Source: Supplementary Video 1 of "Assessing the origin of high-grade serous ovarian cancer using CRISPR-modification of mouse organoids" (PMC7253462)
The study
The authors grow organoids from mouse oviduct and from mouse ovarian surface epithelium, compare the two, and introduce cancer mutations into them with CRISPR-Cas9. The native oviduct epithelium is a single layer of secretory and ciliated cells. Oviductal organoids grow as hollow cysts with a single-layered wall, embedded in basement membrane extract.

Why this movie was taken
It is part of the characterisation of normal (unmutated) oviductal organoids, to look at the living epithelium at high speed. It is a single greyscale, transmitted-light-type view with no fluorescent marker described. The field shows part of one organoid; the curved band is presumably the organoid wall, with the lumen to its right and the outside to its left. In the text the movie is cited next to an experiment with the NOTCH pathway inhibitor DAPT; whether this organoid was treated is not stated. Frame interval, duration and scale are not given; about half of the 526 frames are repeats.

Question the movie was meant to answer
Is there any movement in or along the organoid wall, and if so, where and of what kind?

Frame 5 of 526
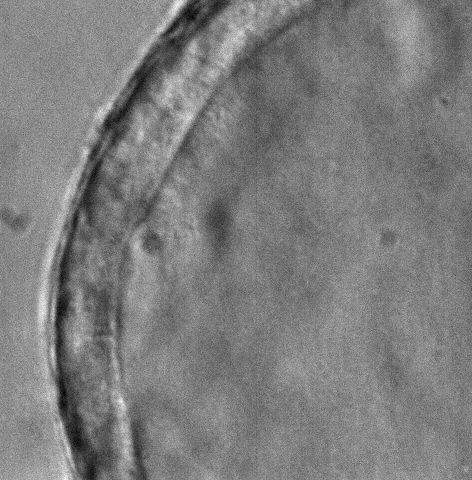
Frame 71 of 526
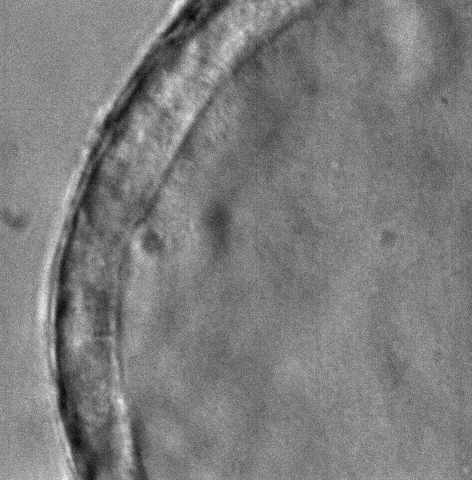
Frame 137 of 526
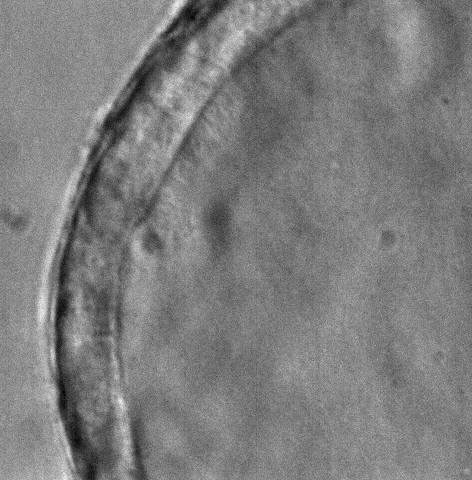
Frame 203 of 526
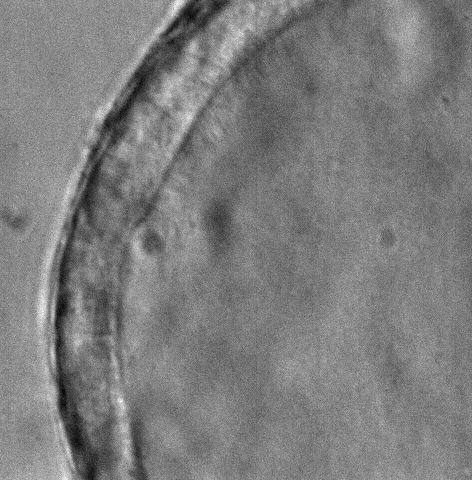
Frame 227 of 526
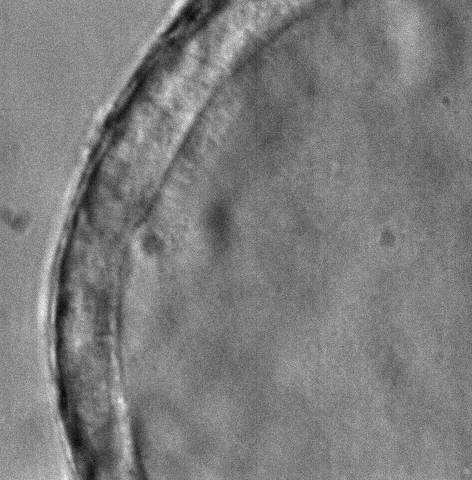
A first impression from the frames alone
A lumen speck creeps away from the wall and seems to change focus, so the flow may have a component through the depth of the cyst. Seen: this speck is faint and poorly defined in early frames (15, 45). By about frames 330-525 it is a clearer small ring a few pixels further from the wall and slightly nearer the lower lumen, while the wall and outside debris keep their place. The notes report the sideways creep but not the gradual gain in clarity. Known: beating cilia in a closed cyst can only recirculate fluid. Inference: the speck may follow a three-dimensional loop, so the creep of less than 1 µm estimated in the plane would understate the real transport. It could instead sink or diffuse slowly.

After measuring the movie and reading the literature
Lumen specks rock and creep; no focus change
Four of four specks of debris tracked inside one mouse oviduct organoid creep by two to four pixels while the wall keeps its place, and three of the four also rock back and forth at rates the wall does not share, but the speck singled out by the first reader does not measurably come into focus, so the movie gives no evidence of flow through the depth of the cyst.

The lumen of this oviduct organoid is not still. Four of four mobile particles creep further than matched artificial static particles: the named speck by 3.15 px, the others by 2.1 to 3.6 px. Three of the four pass by a second method; the small ring does not. The wall shifts by less than 0.1 px.

The first reader's key claim was that the speck also grows clearer, as if travelling through depth. That does not hold. Its fitted brightness changes by 4% and its width by 2%, while artificial specks of constant focus vary by about 11%. Single-frame contrast is 17.6 early and 18.1 late, with a scatter of 3.3, so a few still frames can easily suggest a trend. None of the four particles shows a clear focus change. One does brighten, by 19%, and another fades, by 16%, both near the edge of what background alone gives. A small focus change therefore stays possible.

The stills could not show that particles also rock. Three of four swing by 0.2 to 0.6 px at 0.0325 and 0.042 cycles per frame, above matched static particles and absent from the wall; the ring does not. A third rate, 0.0234, appears in all four, but there the wall itself wobbles by 0.18 px, so only the named speck, at 0.41 px, clearly exceeds it.

What drives this is untested. Two of the rates match tufts in view, which makes cilia the natural candidate. But tuft beating predicted particle motion out of sample in none of eight traces, and coherence was inconclusive. The 0.042 rate would need cilia outside the plane. The slow creep may be cilia-driven streaming, diffusion or a bulk shift of lumen contents: squared displacement grows faster than diffusion in three tracks and slower in one. With no time base, no scale and no recording with stopped cilia, these cannot be separated.

The paper uses the movie only to say that cilia beat; the figures of normal organoids are static, and neither the supplements nor the passages read mention lumen particles. Oscillation with net drift near cilia in a closed cavity is already described for the mouse node, cited in PMC4980428. What is left is a small new example, from one organoid, and the depth claim should be dropped.

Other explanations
1) Movement through depth (first reader). For: closed cysts must recirculate (established knowledge); speck2 brightens 19%. Against: named speck +4% against null sd 10.6%; signs differ between particles; 0 of 4 clear. About 12% that depth motion is visible here, 5% for the named speck.
2) Brownian diffusion. For: four single tracks, no time scale. Against: squared displacement rises 2.6-, 3.4- and 2.9-fold between lags 172 and 344 in speck, speck2 and top, more than the 2-fold of diffusion, but only 1.3-fold in the ring; all four have positive x shifts, which chance gives 1 time in 8. 25% as main cause of creep.
3) Slow bulk shift of lumen content (gel, secretion, swelling). For: shared rightward direction and a plateau after about frame 350. Against: particles move up in two cases and down in two. 25%.
4) Stage, camera or whole-organoid motion. Slow drift: excluded at ≤0.1 px by the wall. At 0.0234 it is a live rival: the wall wobbles 0.18 px while the dark spot and outside debris (0.02-0.03 px) do not, and those could be fixed dirt. It could explain rocking at 0.0234 in 3 of 4 particles, not at 0.0325 or 0.042. <3% for the creep.
5) Tracker bias from flickering background. Tested with matched implants: <3% for the drift of speck, speck2 and top, higher for the ring.

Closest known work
Nearest: PMC4980428 (opened, passages): flow model of Kupffer's vesicle, a closed ciliated cavity; it cites mouse-node work in which particles just above cilia make a 'loopy drift' and notes particles moving in and out of the midplane. Same: closed cavity, oscillation plus net drift, depth question. Differs: whirling nodal-type cilia and µm/s streaming; left as new is only that three particles in one oviduct organoid rock and creep, by small pixel amounts. 
PMC5510807 (opened): beads tracked over beating nasal cilia, open edge, steady transport. 
PMC4686873 (opened): human fallopian tube organoids with ciliated cells; passages show no lumen tracking. 
PMC3651731 (opened): mouse fallopian tube beat frequency 20.6-27.3 Hz, varying between cells; no particles. 
PMC9230449, PMC4538602: search openings only, not opened.

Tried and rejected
Repeats: only one identical pair (frames 2 and 284) and one corrupt frame (3); frames 1-3 excluded. A weak period-3 similarity between frames is far from the rocking rates. First registration script failed. Radial-profile Gaussian fits were poorly constrained for speck and dark spot. The satellite beside the dark spot could not be tracked. Narrow-band coherence was indecisive and the out-of-sample prediction from tufts failed. My earlier view that the wall was quite still was corrected: it wobbles by 0.18 px at 0.0234 cycles/frame. The dark spot may be dirt outside the organoid, so it is not counted as a lumen particle.

